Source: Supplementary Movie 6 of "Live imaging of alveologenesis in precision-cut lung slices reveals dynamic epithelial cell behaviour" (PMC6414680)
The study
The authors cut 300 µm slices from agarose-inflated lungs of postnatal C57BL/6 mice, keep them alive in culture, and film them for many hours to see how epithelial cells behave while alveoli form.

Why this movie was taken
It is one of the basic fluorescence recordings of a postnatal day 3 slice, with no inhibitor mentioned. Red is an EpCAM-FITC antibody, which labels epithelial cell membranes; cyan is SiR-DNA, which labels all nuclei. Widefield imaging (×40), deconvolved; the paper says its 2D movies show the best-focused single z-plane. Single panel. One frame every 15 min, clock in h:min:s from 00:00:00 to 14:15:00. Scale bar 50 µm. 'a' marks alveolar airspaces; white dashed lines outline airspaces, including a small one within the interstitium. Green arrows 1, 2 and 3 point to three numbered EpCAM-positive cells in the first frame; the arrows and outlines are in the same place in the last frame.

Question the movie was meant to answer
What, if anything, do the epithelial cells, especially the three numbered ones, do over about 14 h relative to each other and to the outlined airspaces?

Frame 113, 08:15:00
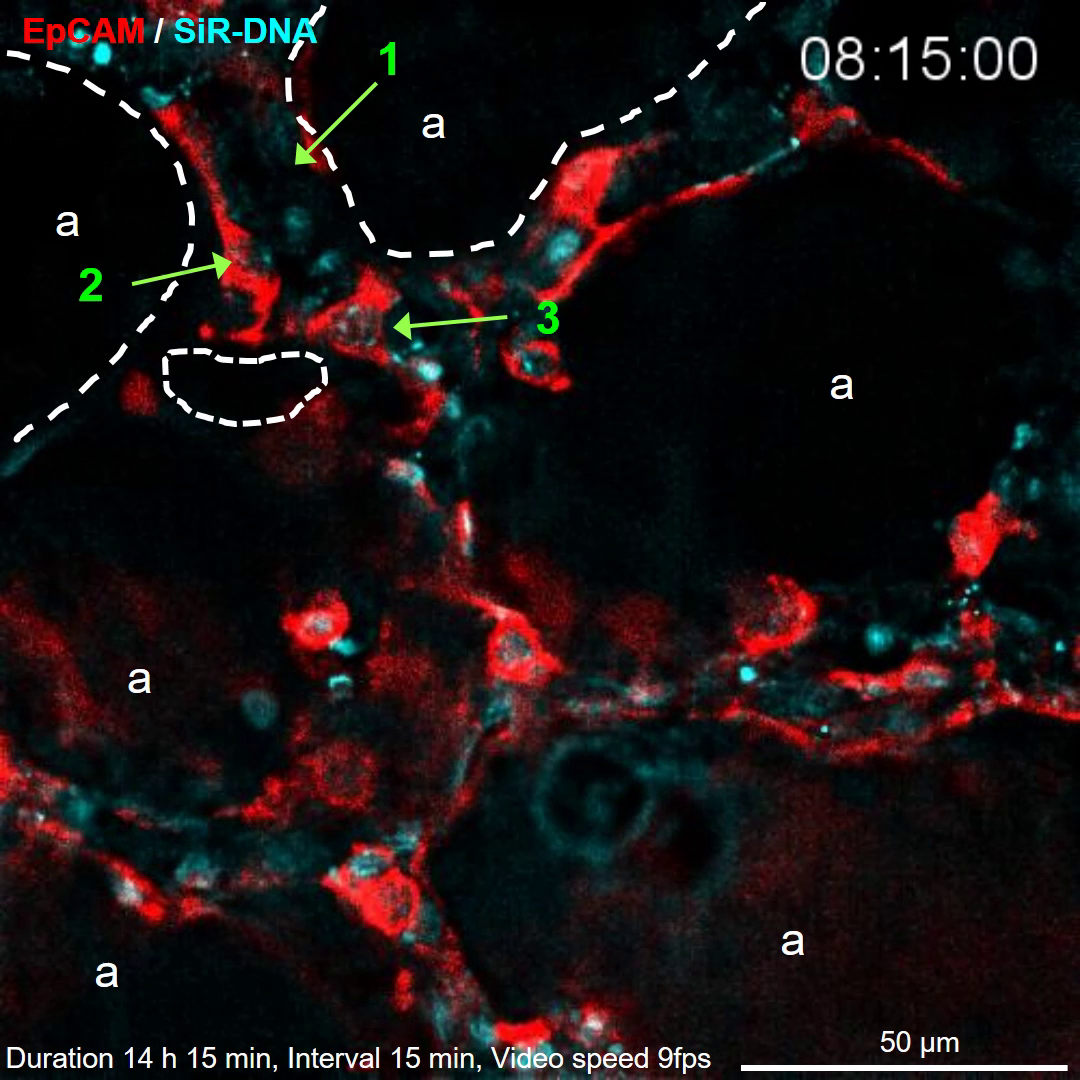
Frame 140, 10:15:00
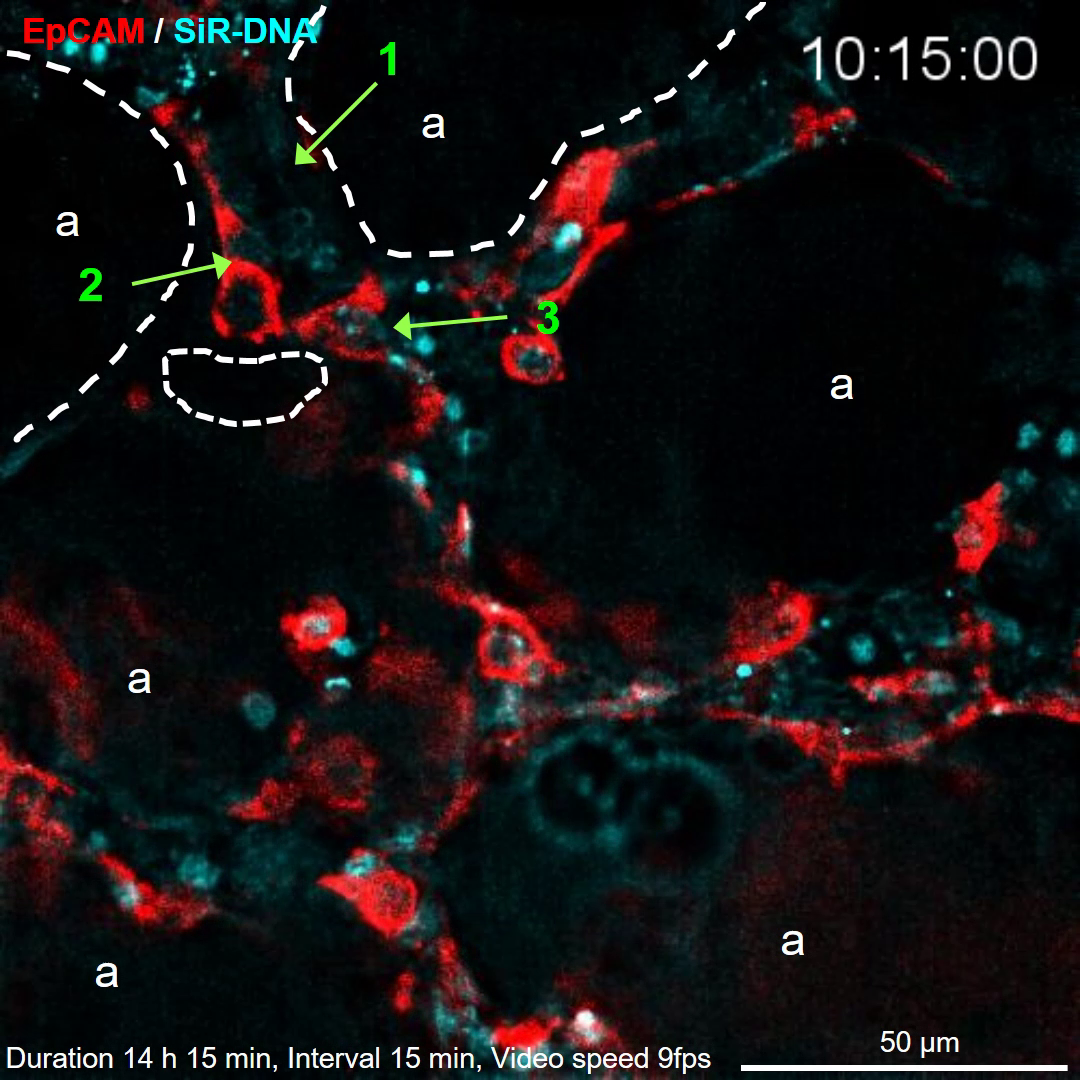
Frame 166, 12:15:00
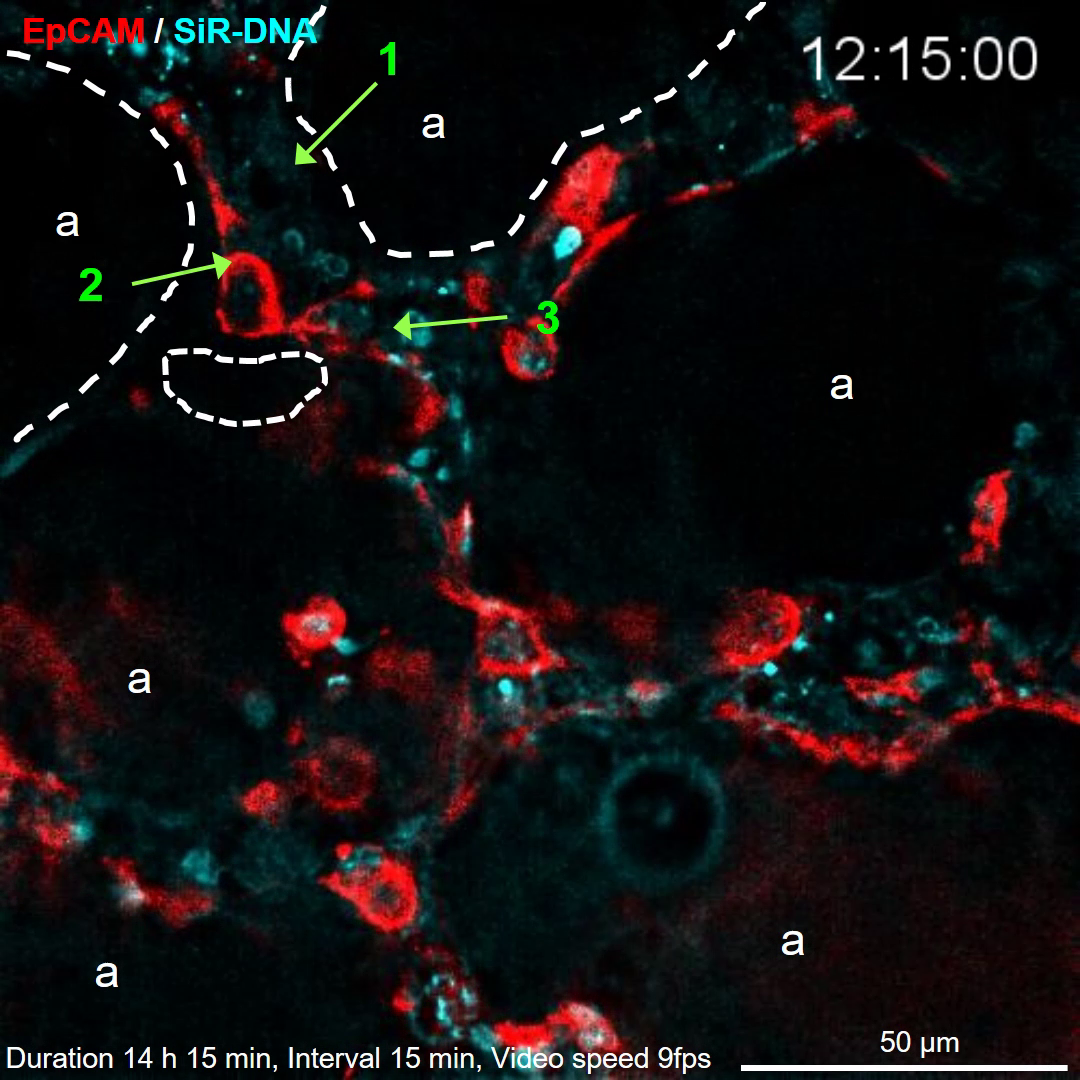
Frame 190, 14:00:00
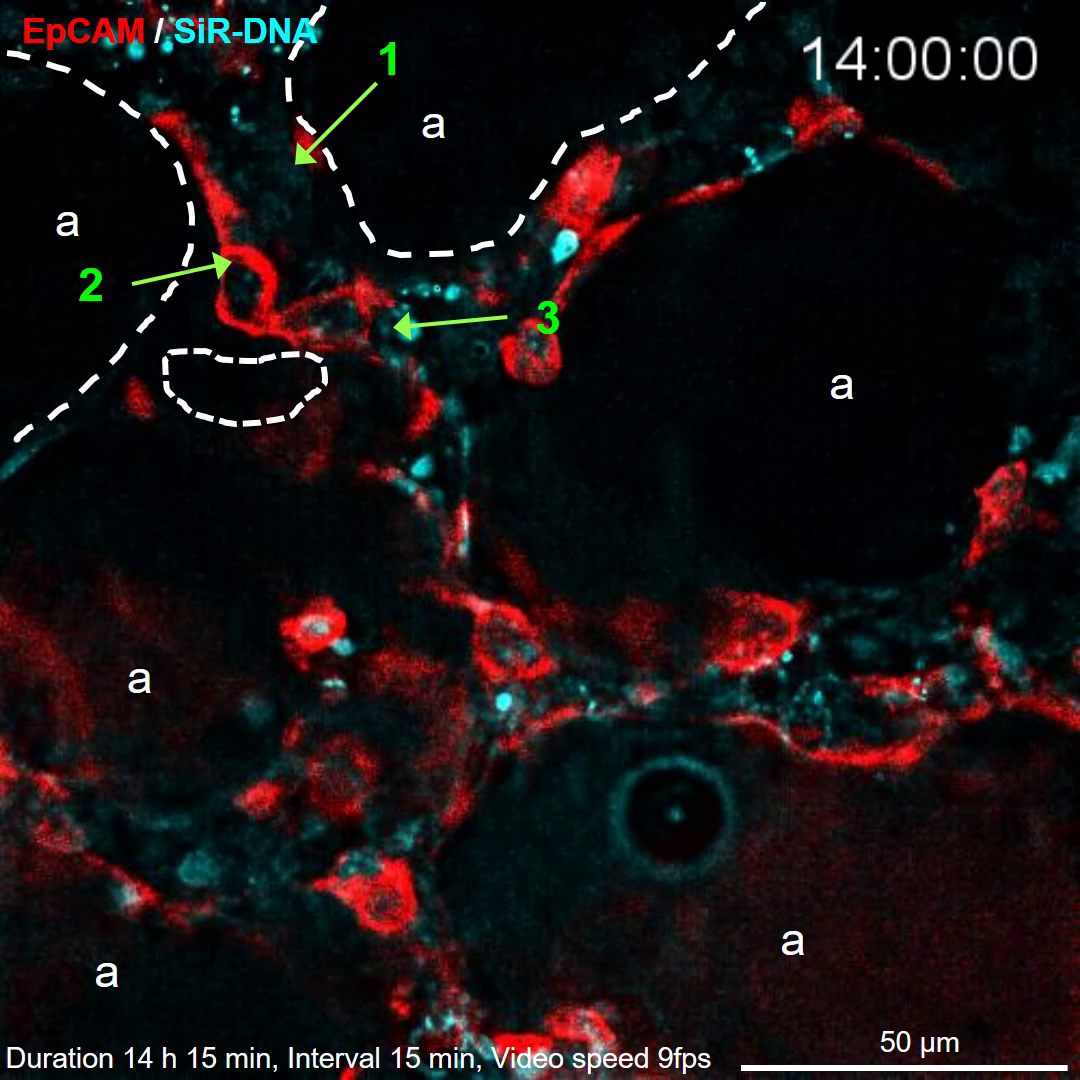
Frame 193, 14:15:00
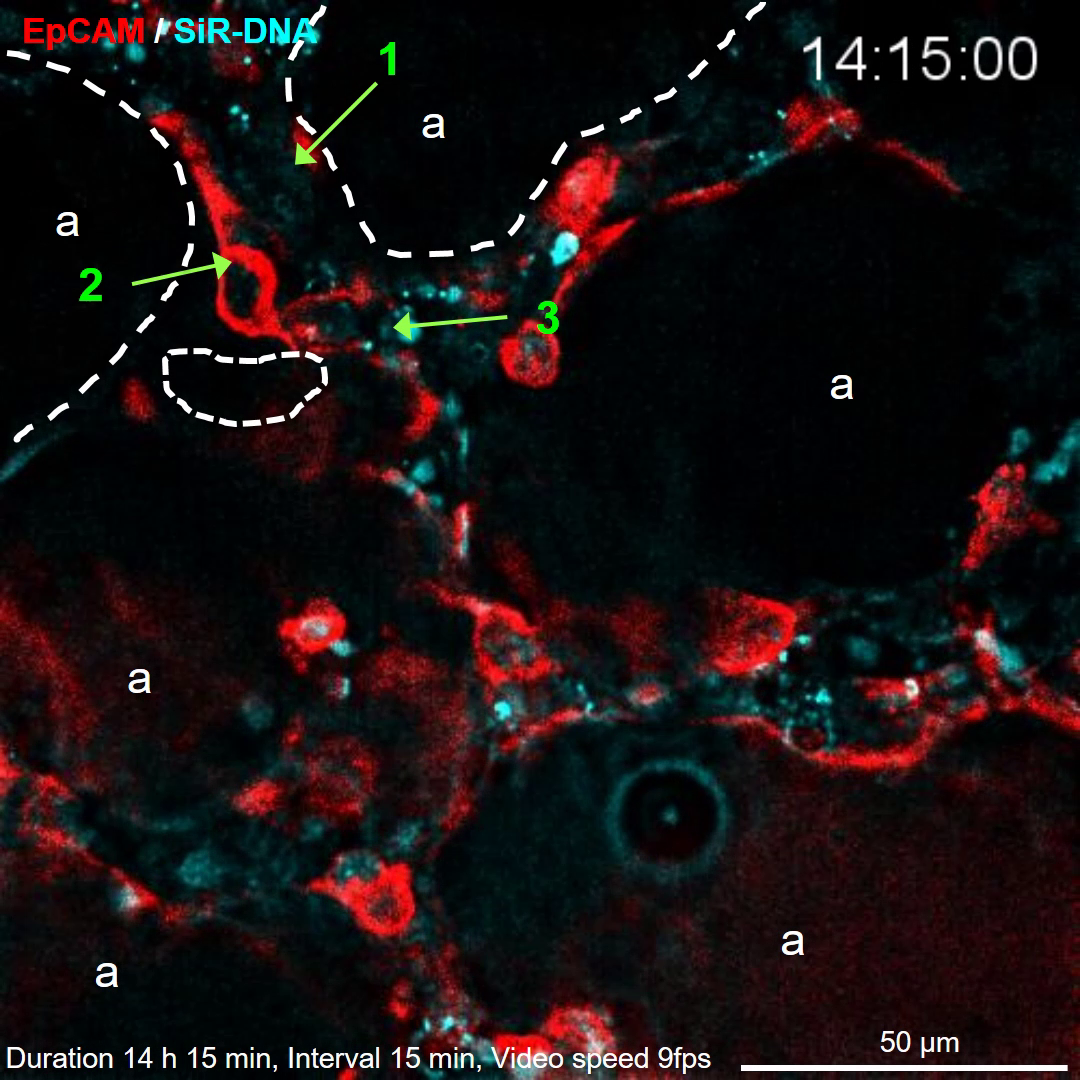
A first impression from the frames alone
An epithelial body opens a dark hollow and closes an EpCAM rim around it, with no clear nucleus inside. In the frames, a dark gap opens in a compact EpCAM-positive body at about 6:45. It becomes a hook by 8:15 and a closed rim by about 9:15. The hollow stays open, though narrower, to 14:15, so it is not a one-frame focus artefact. Cell 3 next to it still shows nuclear signal when the rim closes, so simple dye loss does not easily explain the empty interior. Inference: the options are a microlumen between cells 1 and 2, a large vacuole inside one cell, or an optical section that misses the nucleus. Hollowing of a small epithelial group would be a way to make new luminal surface without a septum growing in from the wall.

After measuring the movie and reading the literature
Dark EpCAM ring, more likely cell than lumen
In one lung slice from a young mouse, a dark ring about the size of a single cell, outlined by an epithelial membrane label, appears and lasts about five hours without a clear nucleus; it is more likely the outline of one rounded cell than a new air space, but the published single plane cannot decide.

The tests that would tell a lumen from a cell section (neighbouring z-planes, apical and junction markers, a fluid tracer) cannot be run on this movie. What is seen is one ring in one movie; its cause is inferred.

At postnatal day 3, epithelial cells in the alveolar wall move and round up. An EpCAM-positive body slides down the wall towards a small outlined space. A dark gap appears at its lower left at about 6:30, a hook at 8:00-8:45, and a rim at 9:15-9:30 that lasts to 14:15. A closed hollow of 26-40 µm2, 5.8-7.2 µm across, was segmented at 18 of 20 time points from 9:30. It does not grow or clearly narrow.

The interior lacks a clear nucleus. Its median SiR is 16.8, against 30-60 in four other EpCAM bodies, and it is below the right-hand ring at 20 of 20 time points. The source figure's SiR-only panel also shows no distinct nucleus there. This counts against calling it an ordinary cell profile and keeps the lumen, vacuole and damage readings open.

Other results count against a lumen. The hollow and rim are the size of one cell. The nucleus of the original body stays above the ring until about 9:45, so the gap did not clearly open inside a solid body. One other body in the movie changes from crescent to closed ring with a nucleus inside. One ringed cell in Movie 9 keeps its outline while its nuclear signal falls from 37.8 to 7.8, although the field also dims. One pair of rings without visible nuclei is seen in the Movie 14A control. The full sequence was found in none of three other movies. EpCAM is mainly basolateral, so a bright lining is not expected of an apical lumen.

The timing is unsure. Red intensity changes field-wide between 7:45 and 8:45, and the rim reads broken at 10:30 when the field is dimmest. The diffuse red before the rim follows the same field-wide changes (r=0.82), so I no longer use it as strong evidence that a membrane entered focus.

The source paper shows the ring in Fig. 3d as cell 2 and describes migration only. Its hollowing events are multicellular, and area B grows from 2.55 to 160.76 µm2. Reviewers raised focal drift and single planes. A later volumetric study reports multicellular ballooning.

My ranking: one rounded cell, off-nucleus or weakly stained, 50%; swollen or damaged cell 18%; microlumen 15%; vacuole 12%; display effect 5%. The authors' z-stack would decide.

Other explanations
1. Swollen, blebbing or damaged cell without visible nucleus, about 18%. FOR: the SiR-poor interior; one pair of smooth rings in Movie 14A with interior SiR-channel values 1-4 (seen). AGAINST: stable size; authors report viability by live/dead. Untested here.

2. Microlumen or hollowing between cells 1 and 2, about 15%. FOR: dark in both channels, persistent, beside other epithelial cells, lowest SiR of 5 bodies; hollowing is reported in this paper. AGAINST: one-cell size, no growth (26-40 µm2, against 2.55 to 160.76 µm2 for the paper's area B), EpCAM-bright inner edge. Apical marker and tracer untested.

3. Large vacuole with eccentric nucleus, about 12%. FOR: nucleus upper right and gap lower left at 6:45-7:30. AGAINST: surface-applied antibody should not brightly outline a vacuole unless membrane is internalised; later the nucleus appears outside the rim. Untested.

4. Display or focus effect alone, about 5%. It explains rim breaks and unsure timing, not 5 h of persistence.

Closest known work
- PMC6414680 (source, opened): nearest. Same: this ring is visible in Fig. 3d as cell 2, and hollowing is a named behaviour. Differs: hollowing there is multicellular and enlarges. Left as new: only the note that this cell-2 profile stays ring-shaped and nucleus-poor for about 5 h.
- PMC11949025 (opened, passages): same: live postnatal mouse lung slices, AT2 cells cluster, extrude and balloon to make a lumen. Differs: multicellular, volumetric; no single nucleus-poor ring in the passages read.
- PMC7658195 (opened, passages): same method and group; reports migration, no hollow in the passages returned.
- PMC13547361 (abstract only): vacuolar apical compartments start epithelial lumens; a lead for the lumen or vacuole reading, not lung evidence.
- PMC5962532 (abstract only): SiR-DNA causes DNA damage responses; bears on the damage rival only.

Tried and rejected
- Repeated frames as the cause of persistence: rejected. Lateral drift: rejected.
- A check used a wrong scale (50/461) and several misplaced background ROIs; its areas and ROI values are not used. Scale and ROIs were corrected in a check, areas re-measured in a check.
- Polar measures before about 7:15 sample open space beside the stalk; not used.
- "Diffuse red equals membrane entering focus": withdrawn as strong evidence, because it follows field-wide red (r=0.82 on frame-to-frame changes). Site red does rise after 8:30 while the field stays dim, so the rim itself is not a field-wide effect.
- General SiR loss as sole cause: not enough; four other bodies keep median SiR 30-60.
- A check hole detector also catches gaps between cells; its counts are not used.
- Upper SiR spot is a window maximum and may include neighbours; supported by eye in a check.

